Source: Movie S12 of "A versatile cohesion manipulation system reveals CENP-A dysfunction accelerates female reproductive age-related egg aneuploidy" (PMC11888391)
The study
The authors made knock-in mice in which REC8, a meiosis-specific cohesin subunit, carries an FKBP12(F36V)-mClover3 tag, so that the small-molecule degrader (PROTAC) dTAG-13 can target it for proteasomal degradation. They use eggs from young females to study chromosome behaviour relevant to reproductive ageing.

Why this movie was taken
It is the combined-treatment condition in a set of four (DMSO control, Cytochalasin D alone, dTAG-13 alone, both). The metaphase II-arrested mouse egg was treated with dTAG-13 (3 µM in the methods), then with Cytochalasin D (5 µg/ml), which disrupts F-actin. Single panel, grey: H2B-mScarlet, marking chromatids. No other structure is labelled. Live confocal imaging, one time point every 6 min; z-stacks of about 40 µm with 1.5 µm spacing were taken, but how they are displayed here is not stated. Printed clock 0 to 300 min; 0 is the start of imaging, not of drug treatment. Scale bar 10 µm.

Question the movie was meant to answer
How are the chromatids arranged over time in an egg given both treatments?

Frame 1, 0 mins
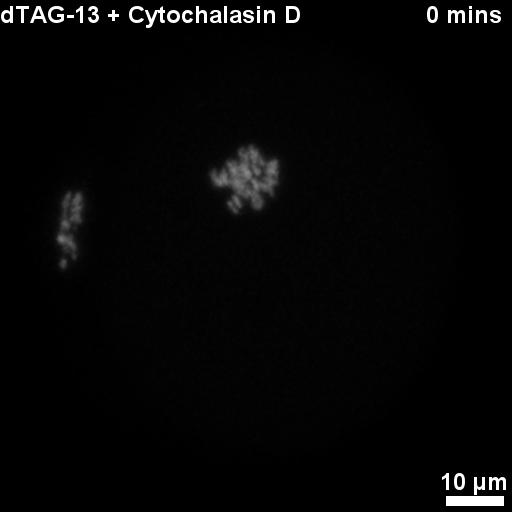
A mouse egg arrested in metaphase II normally holds 20 chromosomes, each a pair of sister chromatids, on a spindle near the cortex until fertilisation. REC8 cohesin, protected around the centromeres, keeps sisters joined, so that opposing microtubule pulls produce tension and stable alignment. F-actin anchors the spindle at the cortex and, in earlier work on mammalian eggs, also runs through the spindle and supports its kinetochore fibres. Here dTAG-13 should remove tagged REC8, mimicking the cohesin loss of ageing eggs, and Cytochalasin D disrupts actin, so the experiment asks how actin influences chromatids whose cohesion is failing. Only chromatin is labelled; REC8 loss, microtubules and actin must be inferred.

At the start, the chromatin is condensed and gathered in two groups. The rosette, about 12 µm across, is probably the egg's metaphase plate seen near face-on. The narrow band lies just beyond the faint outline of the egg's cytoplasm, so it is very probably first polar body chromatin. Rods at the rosette's margin lie in close parallel pairs, as expected of sisters that are still together or only just parting. No widespread scattering has occurred, although both drugs were added earlier, so cohesion may be partly lost already.

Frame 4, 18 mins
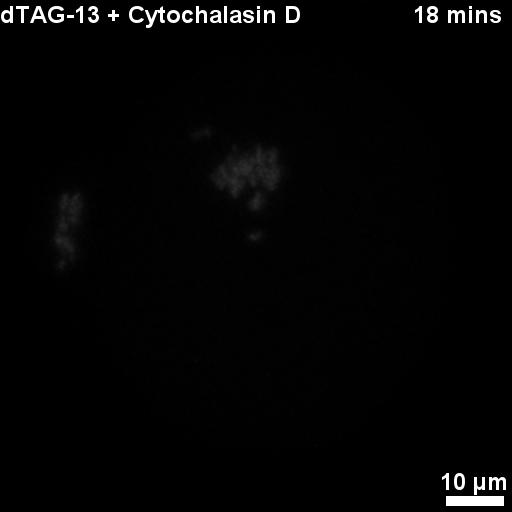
The egg is beginning to lose individual chromatids from its metaphase plate, as expected if too little REC8 remains to hold sisters under tension. By 6 min two slim, apparently single rods lie outside the rosette, on different sides, where none was visible at the start; by 18 min each is about 10 µm from its centre. The jump into view took no more than one 6-min interval, followed by slower drift of roughly 1–3 µm per interval and some turning. That is consistent with a freed chromatid being pulled or carried by microtubules attached on one side only, though a rod entering the displayed depth could look the same, and parentage cannot be traced. A further clump is pulling away at the plate's margin.

Most chromatids remain gathered, so loss is piecemeal so far. The band's unchanged arrangement fits the polar body reading. It dims together with the plate, so the fading at 18 min is not chromatin loss.

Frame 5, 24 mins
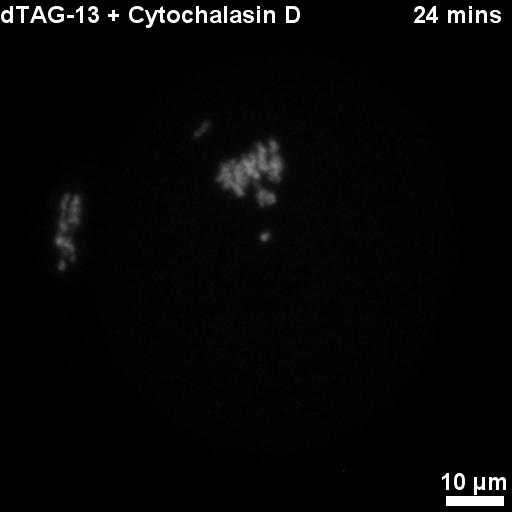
The egg's metaphase plate is reorganising, but most chromatids still hold together. The former rosette now reads as a slanted band about 5–6 µm deep, with many rods side by side across it. The spindle is probably turning so that we see the plate more from the side, which loss of actin anchoring could permit; deformation of the plate itself could look similar, and the spindle is unlabelled.

On this reading the two freed chromatids lie on opposite faces of the plate, as expected if each is held by microtubules from a different pole. Neither moves much farther out: one stays about 10 µm from the plate's centre but turns more steeply, while the other, about 12 µm away, looks rounder, probably because it is now end-on. This second chromatid and the lobed clump shift sideways together by nearly 2 µm while the polar body chromatin stays put, suggesting shared spindle movement. The clump remains close to the plate, perhaps still partly connected, and may contain more than one chromatid.

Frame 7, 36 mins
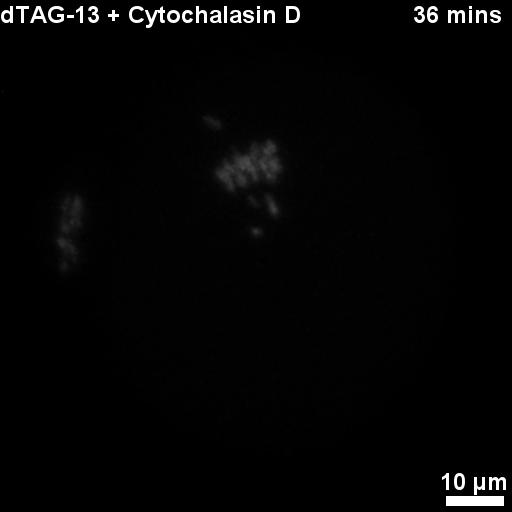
The clump that left the metaphase plate has now come apart, supporting the suspicion that it held more than one chromatid. Still a single lobed body at 30 min, by 36 min it appears as two bodies about 3 µm apart, one a slim, much fainter rod. The brighter one is also several times larger in area, so it probably still holds more than one chromatid, unless the faint one lies partly outside the displayed depth. They may have been held together by remaining REC8, or be unrelated chromatids that had been lying together; both are on the same side of the plate, so this is not sisters being drawn to opposite poles.

The freed chromatid across the plate swings through about 80° over 12 min. It now leans the same way as the rods in the plate, though still some 40° off the presumed spindle axis, while the two new bodies lie closer to that axis. Mouse chromosomes carry their centromeres at one end, so one-sided microtubule pulling could turn them this way. Neither earlier escapee travels farther out; both end slightly nearer the plate, which suggests restless, tethered movement rather than steady poleward segregation. The plate itself persists as a coherent band, so the egg remains far from full scattering.

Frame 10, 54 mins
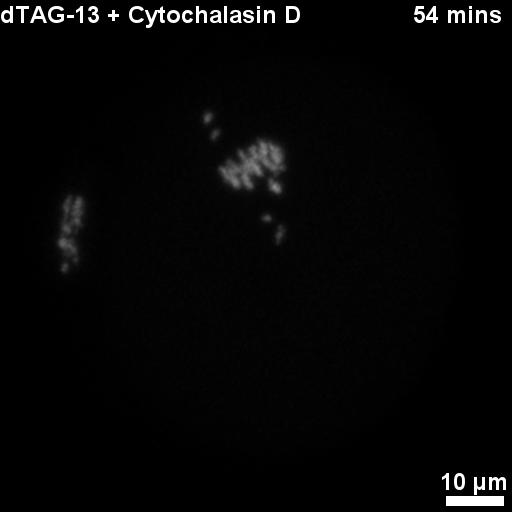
The egg is moving freed chromatids in both directions, so escape from the metaphase plate is not one-way. If identities hold between frames, the brighter rod of the former clump goes from about 9 µm to 5 µm from the plate's centre between 42 and 54 min, ending against the plate, while its dimmer neighbour moves out from about 6 to 9 µm. A chromatid without its sister cannot be held stably by opposing pulls. Its microtubules probably detach and reattach, as error-correction kinases such as Aurora B/C promote in other work, while plate-directed forces push it back.

A second body appears on the opposite face by 42 min, making two there and three on this side. Together the two carry about twice the chromatin signal of the earlier single body, so the second is more likely newly freed, or newly in view, than a fragment of the first. The farthest chromatid stays about 13 µm out. A lobe protruding from the plate at 42 min is gone by 48, perhaps reabsorbed. The plate, its rods now clearly side by side along the presumed spindle axis, still keeps most chromatids.

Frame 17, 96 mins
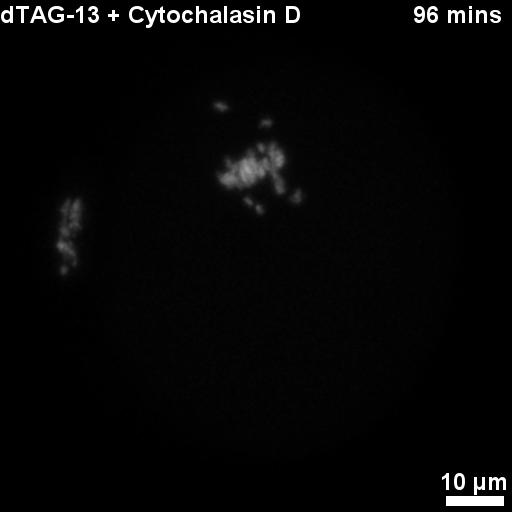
The egg draws loose chromatids back to one end of its metaphase plate while others leave its faces. The brighter rod that had reached the plate by 54 min stands slightly off that end at 60–66 min, then joins it again by 72 min as an outward-pointing arm. A second near-side body, about 12 µm from the plate's centre at 66 min, moves in to about 8 µm by 84 and reaches the arm's tip, then stands slightly apart again by 90. The arm is therefore mainly chromatin being recaptured, probably through reattached microtubules and plate-directed forces, rather than rods newly splaying.

Traffic also runs outward. One of the two bodies across the plate closes in on it by 72 min and is no longer separate there at 78, when a new body emerges farther along that face, joined by a second at 84. On the near side, a body about 9 µm out at 84 min has gone by 90, when two small bodies appear beside the plate; by 96 they sit 6–7 µm from its centre. Whether any is the same chromatid is unclear.

The plate's rods lie side by side until 66 min, but by 84 its outline is ragged. More sister pairs may have lost cohesion and tension, although a turning spindle could also blur the pattern. About five bodies are loose at 96 min, against four at 54. The chromatin has not divided into two sets, so this resembles cohesion failure within arrest rather than anaphase.

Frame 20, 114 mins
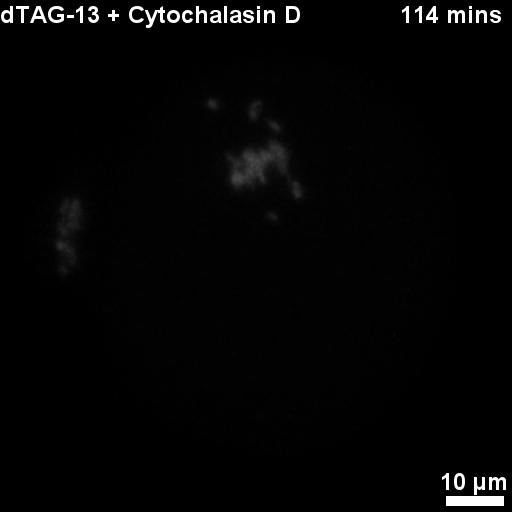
The egg releases chromatids from its metaphase plate by steady pulling, as well as by the restless back-and-forth seen earlier. A knob at the plate's edge at 96 min is free by 102 and roughly 6 µm farther out by 108, having moved about 3 µm per interval in much the same direction. A body ahead of it also moves outward, and by 114 the two form one lobed shape about 10 µm from the plate's centre. Such convergence probably reflects attachment to the same pole; renewed cohesion is unlikely.

On the opposite face, two neighbouring bodies part: one moves outward, while the other nears the plate and is no longer separate by 108, probably recaptured. The arm at the plate's end stretches toward a loose body, leaving a two-lobed piece nearly detached. Another body appears beside the plate by 114.

The plate is increasingly notched but remains central. Polar body chromatin blurs and dims with it at 114, so that fading is not chromatin loss.

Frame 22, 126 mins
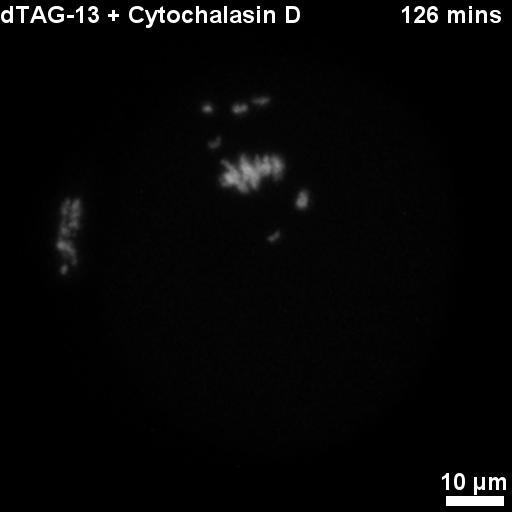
The egg sheds more chromatids while its metaphase plate persists as an ordered core. The two-lobed piece at the plate's end is fully separate by 120 min, nearly 11 µm from the plate's centre, then stalls. On the same face, a smaller rod holds at about 9 µm, then moves out some 2–3 µm by 126.

Opposite, the bodies nearest the plate move outward and regroup, so three now sit 11–14 µm from its centre in a loose row. This fits gathering toward the broad, acentriolar pole typical of mouse egg spindles, though no pole is labelled. A fourth body appears beyond the plate's other end only at 126, either newly freed or newly in view.

The plate again shows rods side by side along the presumed spindle axis, so the disorder noted at 84–114 min was not lasting and may partly have been blur; polar body chromatin sharpens and brightens simultaneously. Many remaining chromatids probably still have paired attachments and enough cohesion for tension.

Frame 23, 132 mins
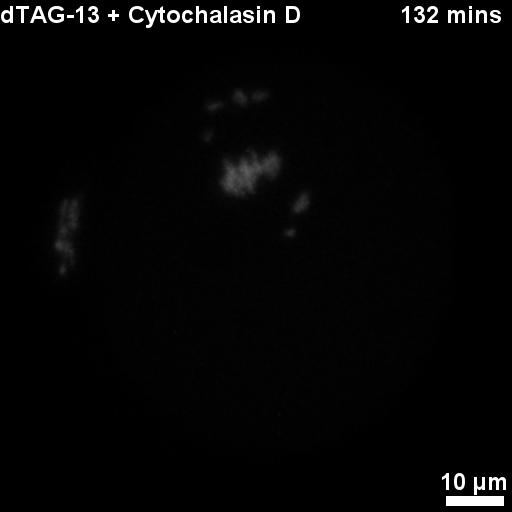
The egg is gathering its freed chromatids toward two opposite sides of the persistent plate, which strengthens the idea that they are drawn toward the spindle poles. Across the plate, the three bodies that sat at 11–14 µm from its centre now all lie near 13 µm. The middle one moves out by about 2 µm, and the row draws in from roughly 9 to 8 µm across. The fourth body moves outward by nearly 2 µm and turns steeper, so it was not simply passing through the displayed depth, though its origin remains uncertain.

On the near side, the small rod shifts nearly 3 µm sideways toward the two-lobed piece without returning to the plate. Microtubules focused on a common pole would produce this convergence without renewed cohesion; spindle deformation could contribute.

No new chromatid clearly leaves. A notch now marks off one end of the plate, but polar body chromatin dims and blurs too, so the plate's softer outline is not evidence of chromatin or cohesion loss.

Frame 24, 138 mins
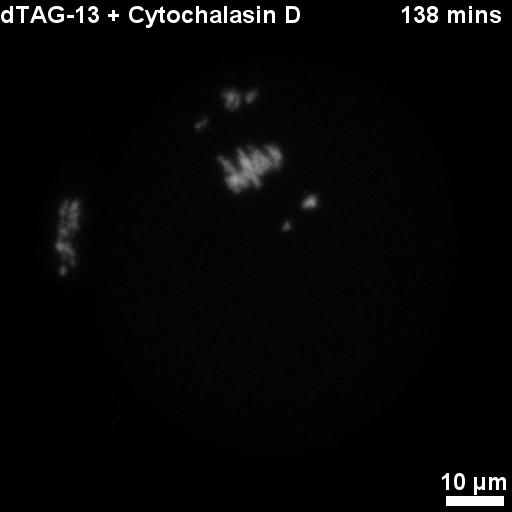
The egg continues to gather freed chromatids across the plate, further supporting a pull toward a shared pole. Four bodies there become three, and the middle one is now larger and lobed. The likeliest reading is that the outer member of the row moved in about 2–3 µm and joined it, while the fourth body moved out by nearly 2 µm to about 11–12 µm from the plate's centre. Identities could instead have switched and one body left view.

Gathering is less clear on the near side. The two-lobed piece moves outward and becomes compact, probably turning end-on, while the small rod edges plateward; their separation stays near 6 µm.

The plate remains an ordered core of side-by-side rods and sharpens together with the polar body chromatin, confirming that its softness at 132 min was largely optical. One end rod now splays away from its neighbours and another projects from the opposite face. These chromatids may be losing balanced tension, but neither has left the plate.

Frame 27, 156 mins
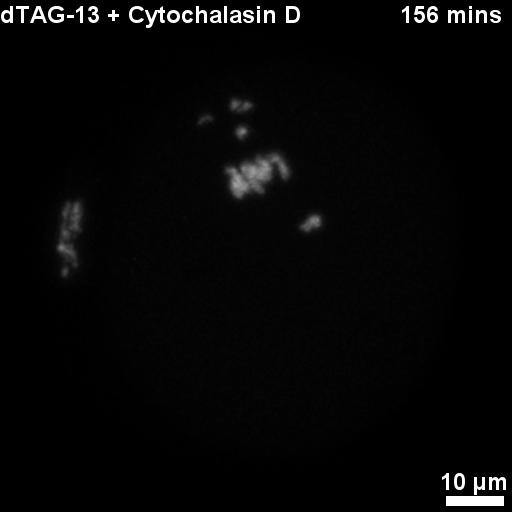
The egg shows both sides of life for a freed chromatid: clustering at a presumed pole and return toward the plate. Across the plate, one body leaves the lobed cluster and moves steadily inward, from about 10.5 µm from the plate's centre at 144 min to 8 µm at 156, without yet reaching it. Probably it exchanged its microtubule attachments or was pushed by plate-directed forces, so the gathering seen earlier was reversible. What stays behind is a side-by-side pair about 2 µm apart; sisters or neighbours cannot be distinguished. The small outlying rod ends slightly farther from the plate.

On the near side, convergence resumes abruptly. The larger piece shifts nearly 4 µm between 150 and 156 min to meet the small rod, about 12 µm from the plate, supporting a shared pole.

The plate persists, but its ends are unstable: the splayed rod draws in by 156, while a rod at the other end swings out like a hinged arm, still attached. Nothing clearly detaches.

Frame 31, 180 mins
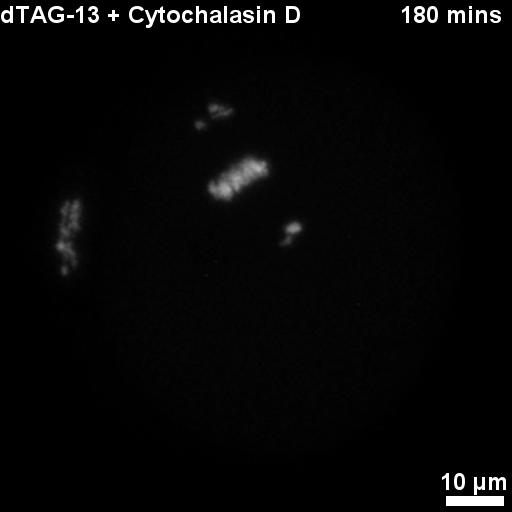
The egg takes a freed chromatid back into its metaphase plate, completing the return suspected at 156 min. The inward-moving body lingers about 8 µm from the plate's centre, then closes to about 5 µm by 168 min and is no longer separate at 174. A single chromatid could be held there by microtubules from both poles on one kinetochore (merotelic attachment), without renewed cohesion, though overlap in the view is possible.

The plate then tidies its ends. The hinged arm, reduced to a knob at 174 min, and the splayed rod are both drawn in by 180, leaving a compact band while polar body chromatin stays equally sharp. No new escape is visible.

Across the plate, the paired bodies part to about 5 µm, then rejoin by 180. The near-side bodies loosen but stay close. Plate and loose chromatids together shift about 3 µm toward the stationary polar body chromatin, supporting a shared spindle. In the DMSO-treated companion egg the plate wanders by several micrometres too, so the drift need not reflect lost actin anchoring.

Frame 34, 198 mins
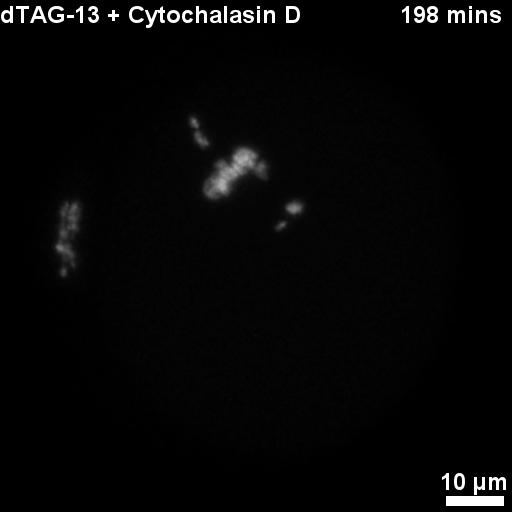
The egg's loose chromatids and plate turn together, the best evidence so far that one spindle holds them all. Between 180 and 198 min the plate rotates by roughly 10°, and the line joining the two outlying groups by roughly 15°, in the same direction while polar body chromatin stays put. Lost actin anchoring could ease such turning, but plates in the companion DMSO-treated and dTAG-13-treated eggs swing by comparable angles, so it is not specific evidence of actin loss.

Across the plate, the small rod moves steadily inward, from about 11 to 8 µm from the plate's centre. The cluster swings in behind it and compacts, and by 198 min the inner body is the larger. Perhaps a chromatid changed partners, but turning of the bodies could mimic this. The near-side bodies part to nearly 4 µm.

The plate loses its compact outline again: its waist narrows, a knob on the far face at 192 min is partly drawn back by 198, and a lobe at one end splays toward the near side. Balanced tension is probably failing locally, but nothing clearly detaches.

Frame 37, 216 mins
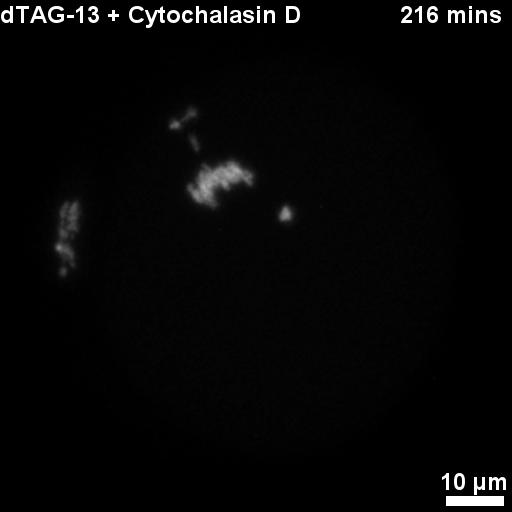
The egg is still sorting loose chromatids individually while bending its metaphase plate. Across the plate, the inner body proves composite: it turns lobed and elongates, and by 216 min its brighter part has moved out to about 12 µm from the plate's centre, leaving a dimmer rod near 8 µm. One was probably pulled toward the pole while the other stayed on different attachments. The outgoing piece now meets the outer body through a thin chromatin strand, probably chromatid arms lying end to end; stretched or entangled chromatin is possible.

On the near side, the small rod moves about 2 µm plateward by 204, then disappears by 210. Recapture, merging with its neighbour or loss from the displayed depth are all possible.

The splayed lobe is drawn closer, but the plate bows, both ends toward the near side. Since the line joining the outlying groups barely rotates, uneven forces within the plate are likelier than simple spindle turning. Plate and loose bodies again shift 2–3 µm toward the stationary polar body chromatin.

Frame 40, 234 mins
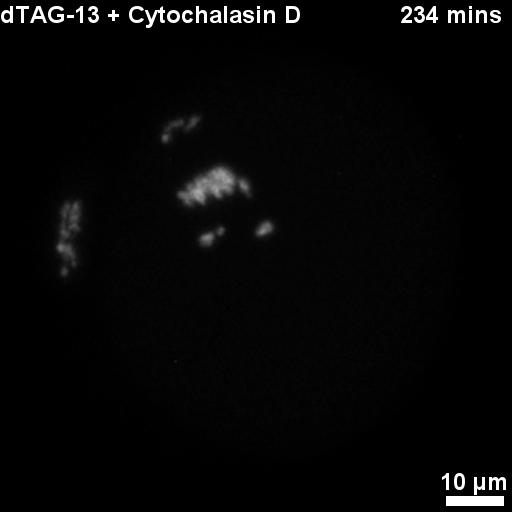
The egg has entered a new burst of chromatid loss from the near face of its metaphase plate. By 222 min a sizeable piece lies free about 3 µm beyond the splayed lobe, which shrinks correspondingly. It travels roughly 5 µm in the next interval, to about 12 µm from the plate's centre, then swings sideways and back to about 9 µm. Such fast, reversible motion suits one-sided microtubule pulling; its size could mean joined sisters or several chromatids. A knob left at that end at 228 min probably detaches too, joining it by 234. At the plate's other end a rod separates by 228 but stays alongside, perhaps still held by both poles.

Across the plate, the dim rod moves out over 3 µm by 222 min, completing a row of three at 11–12 µm, consistent with a broad pole. The thin strand has gone, so it was probably a transient overlap or contact of arms.

The remaining plate straightens, suggesting the departed chromatids contributed to its bowing. About seven bodies are loose, yet an ordered core persists.

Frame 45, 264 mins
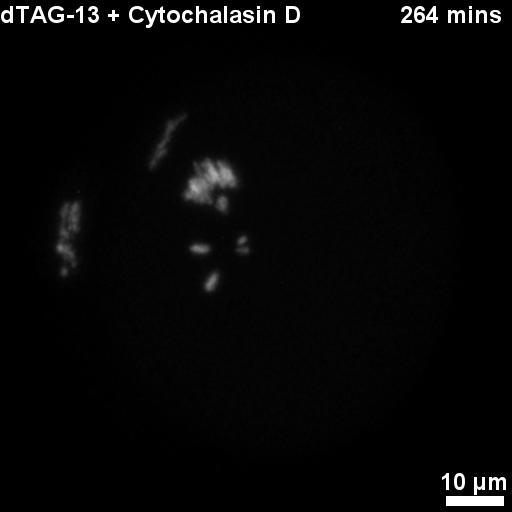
The egg is now pulling loose chromatids well beyond the former outlying groups while its plate keeps exchanging members. The piece shed at 222 min appears to return to about 6 µm from the plate's centre by 240 min, close to the near face, but by 246 no body remains there and two larger bodies lie together 9–11 µm out. One then travels steadily to about 18 µm at 264 min, the farthest yet, while the other moves out only to about 12 µm. Each carries two to three times the signal of the smallest bodies, so each probably holds more than one chromatid. They part from about 3 to 6 µm, which weakens the idea of a single tight pole; the spindle may be splaying or lengthening.

The end rod rejoins the plate by 240 min, but a rod appears off the same end by 252, perhaps the same one, and seems to move out to pair with a small near-side body by 264. Across the plate, the row of three becomes a thin, dim line about 11 µm long. At 258 min it briefly resolves into several slender strands and a separate body, so chromatid arms lying end to end are likelier than one stretched chromatid, though stretching or entanglement may contribute.

The plate keeps its side-by-side rods, but a lobe emerging from its near face at 258 min is nearly free by 264.

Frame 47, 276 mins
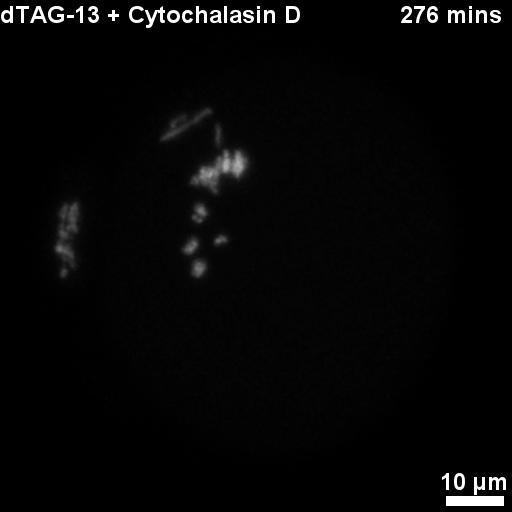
The egg's metaphase plate is breaking into two blocks while more chromatin leaves it. The lobe that was nearly free becomes a composite cluster still touching the plate at 270 min, then separates, reaching 8–9 µm from the plate's centre by 276. A thin rod also appears off the opposite face, roughly along the presumed spindle axis. It may have come from the plate or from the outlying line, which rearranges simultaneously.

That line shortens from about 11 to 7 µm, then reappears near 10 µm as a slender strand with a second one beside it. Rapid rearrangement of several chromatids fits best, though stretching and recoil remain possible.

On the near side, the farthest body holds at about 17–18 µm while its neighbour moves out to about 15, so the two converge, partly reviving the shared-pole reading.

Plate rods and outlying groups turn together by roughly 15° while polar body chromatin stays put, again pointing to one mobile spindle. Parallel rods persist mainly in one plate block, where balanced tension probably survives.

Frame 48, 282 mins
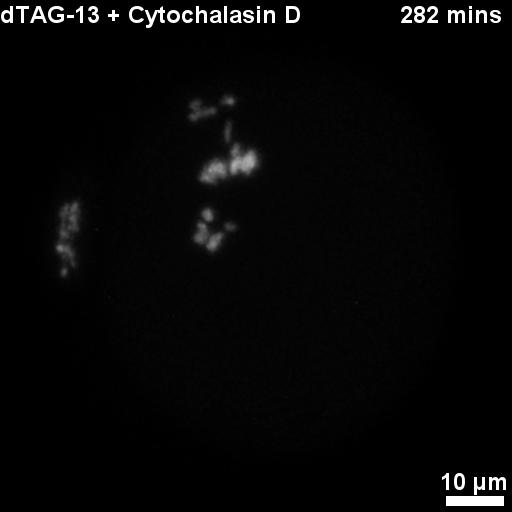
The egg draws its most distant chromatids back in, so their long excursion was reversible and need not mean lasting spindle elongation. In one interval the farthest near-side body returns from about 18 to 14 µm from the plate's centre, and the four bodies there gather into a group roughly half as long. Rapid convergence supports attachment to a shared pole; local spindle shortening or refocusing could contribute.

Across the plate, the 10 µm strand gives way to a short, lobed piece and a separate compact body. Chromatids that had overlapped end to end could have parted this way, although recoil of stretched chromatin remains possible. The thin rod nearer the plate stays about 6 µm out, shifting with it while polar body chromatin stays put.

A narrow gap now divides the two plate blocks. They lie side by side at the presumed equator, so this is fragmentation, not anaphase. One block draws in its arm; the other extends a knob toward the thin rod, possibly another chromatid losing balanced tension.

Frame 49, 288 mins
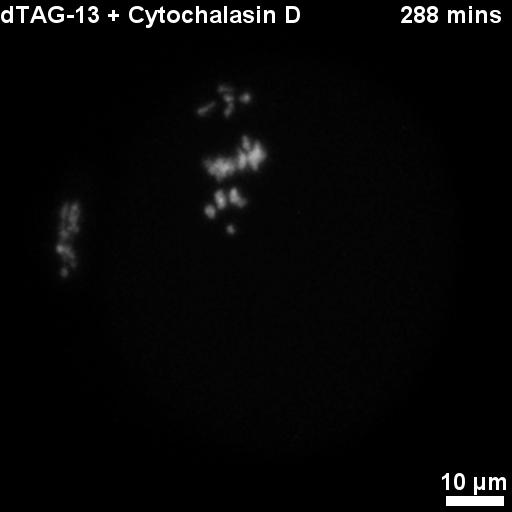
The egg now moves most of its near-side chromatids back toward the plate, extending the return seen at 282 min. If identities hold, the group's average distance from the plate's centre falls from about 11–12 to 9 µm, and its two larger bodies sit only 6–8 µm away, while one small body lags near 12 µm. The group thus loosens as it returns, so its chromatids are probably moved individually, by changed attachments or plate-directed forces, and not just carried by spindle shortening. None clearly rejoins.

Across the plate, the lobed piece resolves into a slender rod and several small bodies. The thin rod near the plate is no longer there; it may have moved out about 3 µm to join this group, or been recaptured beside the lengthened knob. About 40% of the egg's chromatin signal now lies outside the plate, near the most so far.

The two plate blocks touch again, so the 282 min gap was not a lasting break. Their edges are more ragged while polar body chromatin stays similarly sharp, so some rods are out of line, though one frame cannot show a lasting loss of alignment.

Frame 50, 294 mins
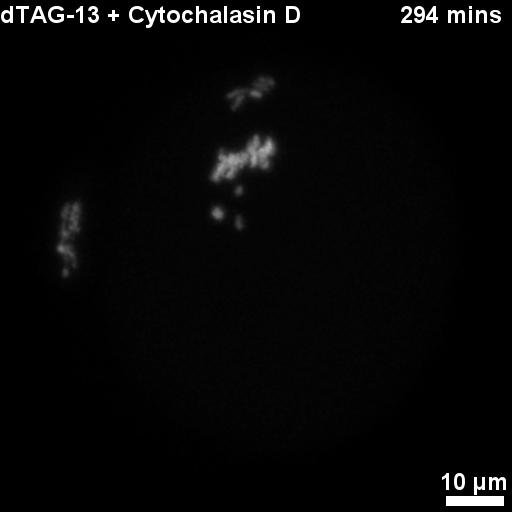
The egg appears to recapture several near-side chromatids, completing the return seen at 288 min. The two larger bodies that lay 6–8 µm from the plate's centre are gone. In their place, the plate's near face is fuller and a single small body remains about 5–6 µm out, perhaps a lobe left behind by one of them. The chromatin signal outside the plate falls from about 40% to 20–25% in this one interval. Microtubule reattachment plus plate-directed forces could achieve this without renewed cohesion, although overlap or loss from the displayed depth is possible. The other two near-side bodies keep roughly their places relative to the plate, so return is selective.

The plate is again one continuous band with distinct side-by-side rods, so the raggedness at 288 min was transient. Balanced tension probably persists or has been re-established for many chromatids.

Across the plate, the scattered bodies, apparently including the slender rod, gather into a branched row of overlapping rods about 9 µm long. Plate and near-side bodies shift together by just over 1 µm away from the stationary polar body chromatin, consistent with shared spindle movement.

